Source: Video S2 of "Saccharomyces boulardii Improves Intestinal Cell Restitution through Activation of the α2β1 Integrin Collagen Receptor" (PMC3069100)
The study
The authors test whether material released by Sb, a non-pathogenic yeast given for diarrhea, affects how intestinal epithelial cells behave after wounding, using cultured human colonic cell lines and force-fed mice.

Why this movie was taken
It is the Sb-treated half of a pair; Video S1 is the wounded monolayer without Sb supernatant. A confluent monolayer of HCT-8/E11 human colonic adenocarcinoma cells was wounded with a sterile toothpick and incubated with filtered Sb culture supernatant (probably diluted 1/8, the standard dilution in the paper). Single panel, phase contrast, no fluorescent marker, 10x objective, in a temperature- and CO2-controlled chamber. At the start the cell-free wound runs across the frame between two cell sheets. The caption states one image every 5 min for 5 h; the file has 151 frames, which does not fit both, so the time per frame is uncertain. No clock or scale bar is visible.

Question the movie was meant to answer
What do the cells and the wound edges do over time in the presence of Sb supernatant?

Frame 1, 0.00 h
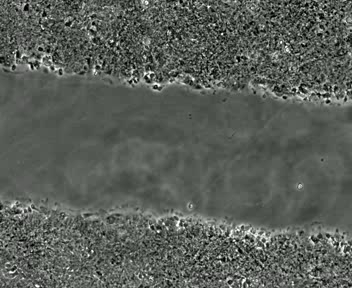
Two sheets of HCT-8/E11 human colonic epithelial cells face each other across a fresh wound, the culture equivalent of a small erosion in the gut lining. In an intact sheet, E-cadherin junctions hold neighbouring cells together while integrins anchor them to the substrate. In other wounded epithelia, loss of neighbours on one side, together with calcium and growth-factor signals from damaged cells, makes edge cells polarise. They push out actin-driven lamellipodia, form new integrin adhesions and pull the cells behind them forward. This restitution reseals the barrier within hours, largely without cell division. Here the medium carries factors secreted by Sb, and the movie asks whether the sheets advance, stall or come apart in their presence; the untreated movie is needed to judge any change in speed.

At this moment the cells have not begun to close the gap. Both sheets are densely packed, and their margins are abrupt, with no broad lamellipodia resolvable at this magnification. Rounded, high-contrast cells or fragments crowd the margins, probably cells damaged or loosened by the toothpick. The wound bed is almost bare, apart from a couple of small refractile bodies, probably detached cells or debris, so any later cover should come from the edges.

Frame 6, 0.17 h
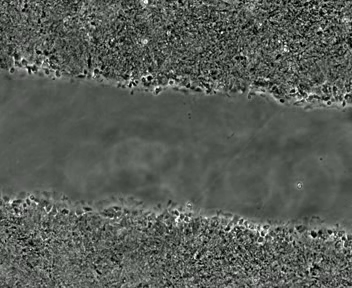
The edge cells have begun restitution: both sheets are moving into the bare bed, the lower one clearly faster. The lower margin has advanced by a few percent of the gap's width and caught up with a refractile body that had sat just ahead of it. That body and the other specks on the bed have barely moved, so this is real cell movement rather than stage drift. The upper sheet has gained only a little.

A thinner, paler fringe now lies ahead of the crowded lower margin, probably edge cells flattening and extending lamellipodia that grip the substrate through integrins. Packed cells spreading into free space could add to this early push. Each front stays nearly continuous and no cells scatter into the gap, consistent with junctions that still hold. The rounded cells remain at the margins. The untreated sheets of Video S1 also set off over these same frames, closing a similar share of their gap (about 7%, against 7 to 9% here), so the start itself does not need Sb factors. The uncertain frame interval prevents a firm speed.

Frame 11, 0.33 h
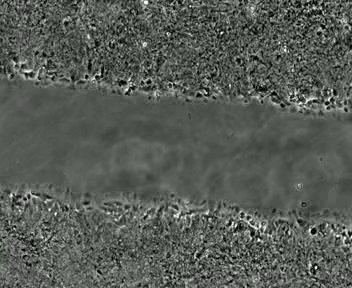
Both sheets are now migrating, and the upper one has begun to keep pace with the lower. Together they have narrowed the gap by roughly a tenth, while most specks on the bed stayed put. The lower front has passed the refractile body it had reached earlier, so the cells seem to move around or beneath it.

The lower edge cells form a wider, thin fringe with streaks pointing into the wound, fitting flattened cells polarised toward free space. A similar, narrower fringe is replacing the abrupt upper margin, which suggests that its edge cells also needed time to spread and build new adhesions before pulling forward. Fewer rounded cells stand out along parts of the lower margin; some have probably flattened or been overtaken.

Both fronts remain continuous, supporting cohesive migration. One dark body in the gap moves far faster than the fronts and is probably a loose cell or debris carried by the medium, not a migrating scout.

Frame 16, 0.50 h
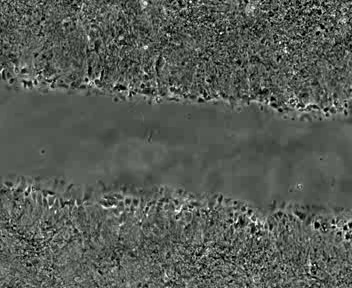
Both sheets keep closing the wound, and the upper one now advances nearly as fast as the lower, so its slow start looks like a delay rather than a lasting defect. Together they have taken up roughly another seventh of the remaining gap, while the refractile body on the bed stayed in place.

Movement now seems to involve cells behind the edge. In the lower sheet, cells behind the thin fringe show clearer, larger outlines, some stretched toward the wound, as expected if leading cells pull followers through their junctions or if crowded cells spread as space opens. In the upper sheet, dark streaks perpendicular to the wound, one of them new, reach several cell rows back. They may mark cells aligned by tension or small separations between them; phase contrast cannot tell which. A flattened patch also protrudes from part of the upper margin.

Both fronts remain continuous. The slender bodies leaving the upper margin outrun it and are probably loose debris.

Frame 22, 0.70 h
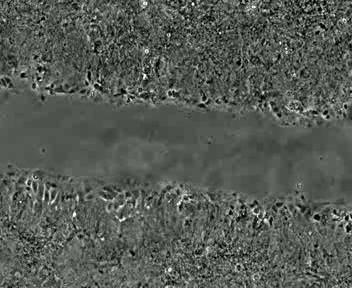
Restitution continues as collective migration: both sheets have advanced, the lower somewhat farther than the upper, and together they have taken up roughly another tenth of the remaining gap. Specks on the bed have hardly moved, while the lower front is now reaching the refractile body near it.

The flattened patch on the upper margin has broadened along the edge into a pale shelf, so more edge cells there have probably spread and gripped the substrate. Dark rounded cells remain behind this shelf, as expected if spreading cells pass beneath or around them.

In the lower sheet, bright-bordered cells have moved forward with the front, and several show larger or longer outlines. Follower cells are therefore advancing and probably spreading, either pulled through junctions or crawling themselves. The upper sheet's dark streaks have not widened into holes, which argues against progressive tearing and makes stretched cells or stable, small separations more likely. No cells visibly detach from either front to migrate alone.

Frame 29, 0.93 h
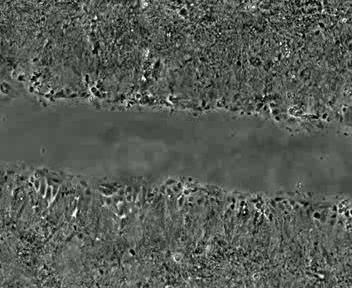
Restitution continues from both sides, and the sheets now seem to gain ground by stretching and spreading rather than by sliding forward as blocks. Together the fronts have taken up roughly another seventh of the remaining gap, while specks on the bed stayed put. Landmarks within the lower sheet moved less the farther they lay from the edge, and those deep in both sheets hardly moved.

In the lower sheet, the bright-bordered outlines behind the front have lengthened and tilted, and fine streaks toward the wound extend farther back. This fits followers aligning as tension passes through their junctions, though cells crawling on their own could look similar. The upper margin's pale shelf is now more continuous ahead of the dark rounded cells, so more edge cells have probably flattened and gripped the substrate.

Neither front breaks up and no holes open behind it, so any junction remodelling has not cost the sheets their visible cohesion.

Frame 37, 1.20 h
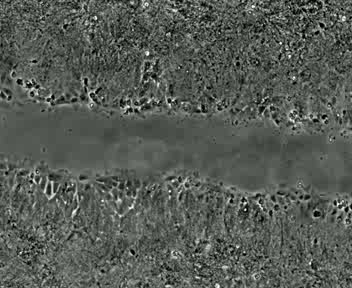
Restitution continues at a broadly steady pace, both fronts taking up about another seventh of the remaining gap. The lower sheet advances unevenly, gaining more ground where elongated followers lie behind the edge than toward its other end, where the front has moved little.

In that faster part, cell borders now form two clearer V-shaped groups, fanning toward the wound and tapering into the sheet. One rear point has hardly moved while the cells ahead advanced, which supports stretching of the rows behind the edge, probably under tension carried by junctions and resisted by anchored cells farther back. The bright borders could also be narrow clefts or steps in cell height, and an abrupt sharpening of the latest image exaggerates them.

The upper sheet's thin shelf has moved ahead of rounded cells that largely lag behind, so spreading edge cells, rather than these rounded ones, probably drive its advance. Farther back, a dark patch has a clearer elongated outline, perhaps a local separation, but it has not become an obvious hole. Both fronts remain cohesive.

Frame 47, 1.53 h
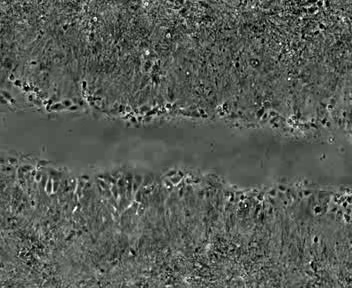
Restitution continues from both sides, the fronts again taking up about a seventh of the remaining gap while small specks on the bed stay put. Cells in the lagging stretch of the lower front have begun advancing clearly and have reached the refractile body ahead of them, so that end was late rather than blocked.

Behind the lower front, the V-shaped groups have loosened: the one nearer the faster end is now mainly two parallel bright borders, and a new mesh of bright outlines has appeared farther along the edge. Followers are probably shifting against one another as they elongate, which needs junctions that remodel without giving way. Phase contrast cannot separate this from changes in cell height.

In the upper sheet, a row of dark oval cells follows a broader thin shelf, consistent with spreading cells leading. The elongated dark patch has shrunk, although abruptly at an image refresh; its failure to enlarge weakens the separation suggested earlier. Both fronts remain cohesive.

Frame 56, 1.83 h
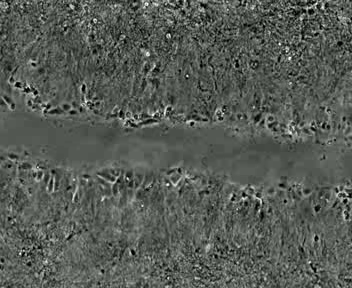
Restitution continues from both sides, the fronts again taking up about a seventh of the remaining gap, and the upper sheet now contributes more than the lower. Its thin shelf has reached the small round body that lay just ahead of it near one end of the wound, while a neighbouring speck on the bed stayed put. Behind the shelf, one dark cell has lengthened along the margin rather than toward the gap. It may be stretched sideways between neighbours, or be a loosened cell carried on the advancing sheet.

In the lower sheet, the rear bright borders of the V-shaped groups have faded, while those nearer the edge persist and a new set of outlines has sharpened behind the stretch that started late. Followers farther back have probably flattened or closed narrow clefts as the zone of strain moved forward, although image compression may contribute to the fading. The upper sheet's dark patch has faded further into pale streaks; no hole has opened, though fading alone cannot exclude a small cleft there. Both fronts remain cohesive.

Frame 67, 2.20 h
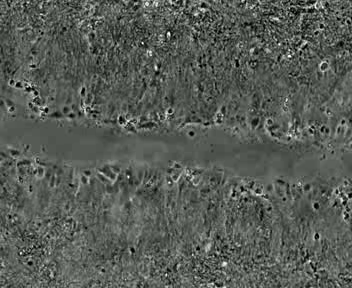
Restitution continues from both sides, the fronts taking up roughly another sixth of the remaining gap while small specks on the bed stay put. The upper sheet's thin shelf has extended beyond the dark cells behind it, and the cell stretched along the margin has shortened rather than leading forward. This again suggests that flat edge cells do the pulling while rounded cells are carried passively.

One rounded body left the upper margin in a quick step, then stalled just ahead of the front. It shows no resolvable protrusion, so it was probably a loosened cell pushed off by the spreading edge, not a migrating scout.

In the lower sheet, one Y-shaped group of borders has lost its rear stem while its arms persist near the edge, and another set of outlines has sharpened beside a second group. Followers are probably still rearranging and flattening as the front advances, although the stem's final loss coincides with an image refresh. Neither sheet opens holes, so cohesion holds.

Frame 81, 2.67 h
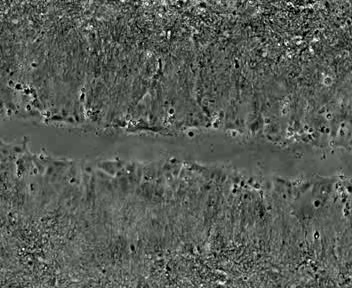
The two sheets keep advancing cohesively, taking up roughly another fifth of the remaining gap over this somewhat longer interval, while specks on the bed stay put. The upper shelf has caught up with the rounded body that had stalled ahead of it and has not moved since, which supports a loosened cell rather than a scout.

In the lower sheet, most V- and Y-shaped borders have gradually faded and parts of the margin now form a smoother line. Edge cells and close followers have probably flattened into a more even layer, although focus or compression could soften the borders too.

In the upper sheet, a dark streak has returned as a narrow line pointing toward the wound, where the dark patch had faded, and another has sharpened nearer the margin. Between the first streak and the shelf, a faint arch-shaped border has formed, narrow toward the rear. Tension probably aligns cells there or opens slender clefts, but no hole has opened and the front is not held back.

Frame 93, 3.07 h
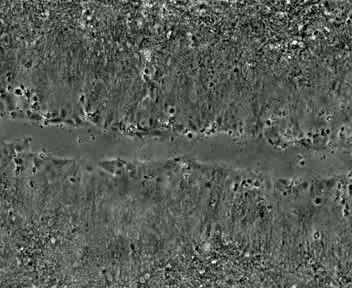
Restitution continues at much the same unhurried pace as before, the fronts taking up roughly a fifth of the remaining gap. Both sheets contribute, and cells behind both margins keep creeping toward the wound. The movement is small over so short an interval and uneven along the wound, so it is easily missed at some points of the edge.

In the upper sheet, a dark round body with a bright rim appeared beside the curved dark streak, which then shortened and disappeared; smaller round bodies now occupy the site. A stressed or dividing cell may have rounded up there, or a loose cell may have settled on top. The streak nearer the margin also faded, so neither streak grew into a tear.

In the lower sheet, a triangular outline has sharpened, with its broad side along the wound, perhaps an edge cell stretched between neighbours. New specks in the gap arrived too abruptly for crawling and are probably loose debris. Both fronts remain cohesive.

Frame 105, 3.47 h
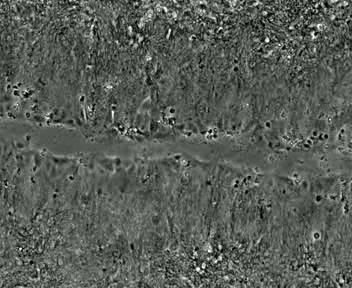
The sheets continue their cohesive advance without a pause or surge. They have taken up roughly three tenths of the remaining gap, a larger share mainly because so little gap is left. Both sheets contribute: the upper sheet's thin shelf has reached the specks newly arrived in the gap, and the lower margin has also gained ground.

Behind the upper shelf, the arch-shaped border has become clearer as its sides lengthened toward the wound, like the earlier V-shaped groups in the lower sheet. Followers there are probably being stretched by the advancing edge. The small round bodies farther back gave way to a dark, angular patch that then faded without opening a hole, consistent with a cell re-spreading or a brief cleft closing. A bright rounded body drifted over the sheet, mostly sideways and a little toward the wound, probably a loose cell.

The lower sheet's triangular outline has softened, probably as its cells flatten into the margin.

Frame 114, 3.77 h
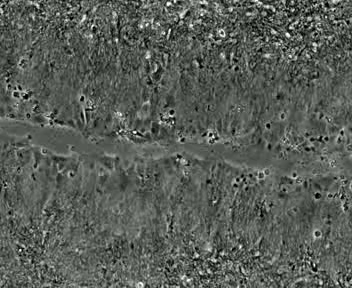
Restitution continues cohesively, with the fronts taking up roughly another quarter of the now narrow gap. Near its middle, the wound is a channel lined by pale, thin margins from both sheets, probably opposing lamellipodia drawing close. Toward one end the boundaries are too faint to tell whether the sheets have met, so fusion and new junctions cannot be claimed.

In the upper sheet, the arch-shaped border has become shorter and less distinct as its narrow rear crept toward the wound. Followers are probably being drawn forward and rearranging as the edge advances. Farther back, a curved, bright-edged outline has formed where streaks and round bodies appeared before. This site may be strained or hold an unhealthy cell, but it has not opened into a hole.

The bright rounded body that had drifted mostly sideways turned toward the wound, outran the sheet beneath it, and stopped near the margin. It is probably a loose cell on top, not part of the migrating layer.

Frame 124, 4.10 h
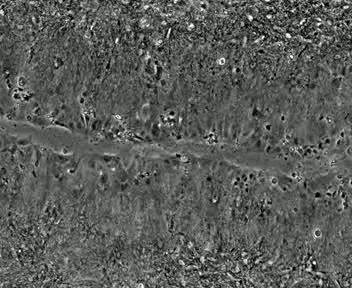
The two sheets are reaching the stage where opposing edges meet. Near the middle, a thin, pale shelf, probably a lamellipodium, has broadened across the channel until the opposing margins seem to touch or overlap. Its bright borders run along both sides, so either sheet, or both, could have sent it out. In other epithelia, such first contacts stop protrusion locally and start new E-cadherin junctions, but phase contrast shows neither, and the shelf's edge sharpened partly at an image refresh, so contact is probable and sealing unproven.

To either side, a channel of bare bed remains and has narrowed only slightly, so closure looks piecemeal, as edge cells reach across where the gap is narrowest.

In the upper sheet, the arch-shaped border has hardly moved. The curved outline farther back has narrowed to a slit rather than opening, which fits a strained site that still holds. Another bright rounded body moved steadily toward the wound while the cells beneath it hardly moved, so it is probably a loose cell on top.

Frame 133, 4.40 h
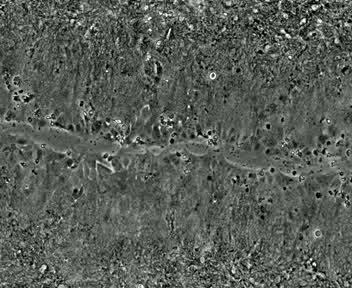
The opposing edge cells are now meeting at several places, so the wound is closing by bridging as well as by steady advance. Near the middle, the channel has broken into short pockets, including a lens-shaped one, with pale bridges between them, while the longer channels to either side narrowed only slightly. Lamellipodia have probably touched or overlapped where the gap was thinnest; whether new E-cadherin junctions seal these bridges cannot be seen. Some pale lobes bulge toward the lower sheet, so the upper sheet probably contributes to the central bridges.

Just behind the lower margin, a sharp, angular bright outline formed and persisted, beside pale streaks pointing into the wound. It resembles the earlier V-shaped groups and probably marks followers under uneven tension, or a narrow cleft between them. The upper sheet's rear slit has not opened into a hole, and its arch remains, so cohesion still holds.

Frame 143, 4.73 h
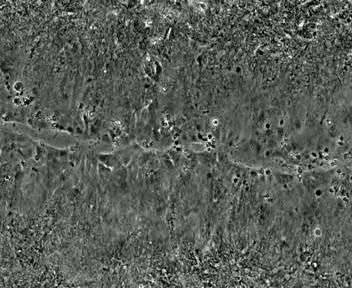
Closure is now spreading along the wound from the places where opposing edge cells first met. Near the middle, the short pockets have mostly given way to continuous cell cover with a thin bright border, while the lens-shaped pocket has shrunk but stays open. On one side, a pale bridge has split the long channel into two pockets; on the other, the channel has thinned until mainly a bright line remains along the lower margin. Edge cells probably extend lamellipodia from each bridge into the adjoining gap, though overlapping edges would look similar, and new E-cadherin junctions remain unproven.

Behind the lower margin, the angular outline has shortened and softened, as expected if followers flatten or a narrow cleft closes. In the upper sheet, the arch has collapsed into a slanted streak and the slit's bright core has faded without a hole opening. Both sheets therefore remain cohesive as they meet. A bright rounded body again outran the cells beneath it, so it is probably loose.

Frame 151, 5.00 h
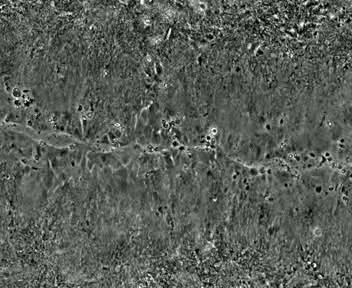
The opposing edge cells have now closed most of the wound, with closure spreading from the existing bridges like a zipper. Near the middle, the lens-shaped pocket shrank steadily to a thin bright seam, and a short pocket farther along the wound was covered. The long pocket toward one end has narrowed to a slim lens, the clearest bare bed left. On the other side, the bright line has broken up among rounded cells, so contact there is likely but harder to judge. A seam may mean abutting or overlapping edges; whether E-cadherin junctions have restored a barrier cannot be seen.

Just behind the seam in the lower sheet, the angular outline gave way to a row of V-shaped borders. Cells there may be stretched as the fronts meet, or upper-sheet lamellipodia may overlap them. The upper sheet's slit and streak persist without opening.

Throughout, the Sb-treated sheets moved cohesively, without visible scattering. At the same frame, the untreated sheets of Video S1 are also cohesive but still face each other across more than a fifth of their original gap. Sb factors may therefore sustain the advance, although one pair of movies cannot prove it.

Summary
Wounding removes neighbours from one side of the edge cells. In other epithelia this triggers polarised lamellipodia, new integrin adhesions and pulling on followers through E-cadherin junctions. In this movie, two HCT-8/E11 sheets in Sb supernatant closed most of a bare wound in a way that fits this, though none of these molecules was visible. Times are nominal because the frame interval is uncertain.

Edge cells were abrupt and crowded at 0 h. By 0.17 h both sheets were advancing, the lower one faster, and the upper nearly matched it by 0.50 h. Nearly two fifths of the gap was covered by 0.70 h, just over half by 1.20 h, almost three quarters by 2.20 h and about nine tenths by 3.77 h. The absolute speed peaked within the first half hour and had fallen about fourfold by 2.20 h, then changed little until the edges met, with no clear pause. Thin, spreading edges led, followers elongated, and rounded cells lagged or rode along. Lamellipodia probably bridged the channel from 4.10 h, and closure spread from those bridges, leaving a seam and a slim pocket at 5.00 h.

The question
With Sb supernatant, both wound edges advance as cohesive sheets and nearly meet. The 0.00, 0.70, 2.20 and 3.77 h frames show the gap narrowing from both sides while edge cells flatten and followers stretch. The 5.00 h frame shows mostly continuous cover. I saw no clear scattering of migrating cells and no tears growing behind the fronts.

The untreated sheets of Video S1 start in much the same way and cover about half of their slightly narrower gap by 1.20 h, against just over half here. They then slow sharply, and more than a fifth of their gap is still open at 5.00 h. The difference is therefore less in starting to move than in keeping going. This fits Sb factors sustaining migration, but it is one pair of movies with unequal wounds, so replicates are needed. Phase contrast resolves individual cells poorly, and the movie shows no integrin changes, E-cadherin junctions or barrier recovery.

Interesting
First, a smoother, less crowded zone spreads backward from both margins, and cells move less the farther they lie from the edge. Spreading probably travels through follower rows and supplies much of the new cover. The untreated sheets smooth in the same way until about 1.5 h, but then their cells become sharply bright-bordered across the sheets, as if rounding or pulling in, while the Sb-treated sheets near the wound stay smooth. I am moderately sure, since focus and image processing also alter texture. Nuclear tracking and cell-area measurements in replicate pairs would test whether Sb keeps followers spread.

Second, V-shaped borders recur behind the lower margin, including at 2.20 and 5.00 h, and an arch forms in the upper sheet by about 2.5 h. They may mark uneven tension around leading cells, narrow clefts or overlap. Their recurrence is fairly certain, their cause is not. Labelled E-cadherin and actin, with laser cuts or traction measurements, could distinguish these.

Third, absolute closure slows as the gap narrows, but gap width alone does not set the speed. When the two gaps are equally wide, at a little under half of the untreated one, the Sb-treated edges close about three times as fast as the untreated ones. Followers may resist stretching, or crowding pressure may be spent, and Sb may delay either. Blocked division, contractility or integrin inhibitors, and a permeability tracer at the seam would test the cause and whether contact restores a barrier.

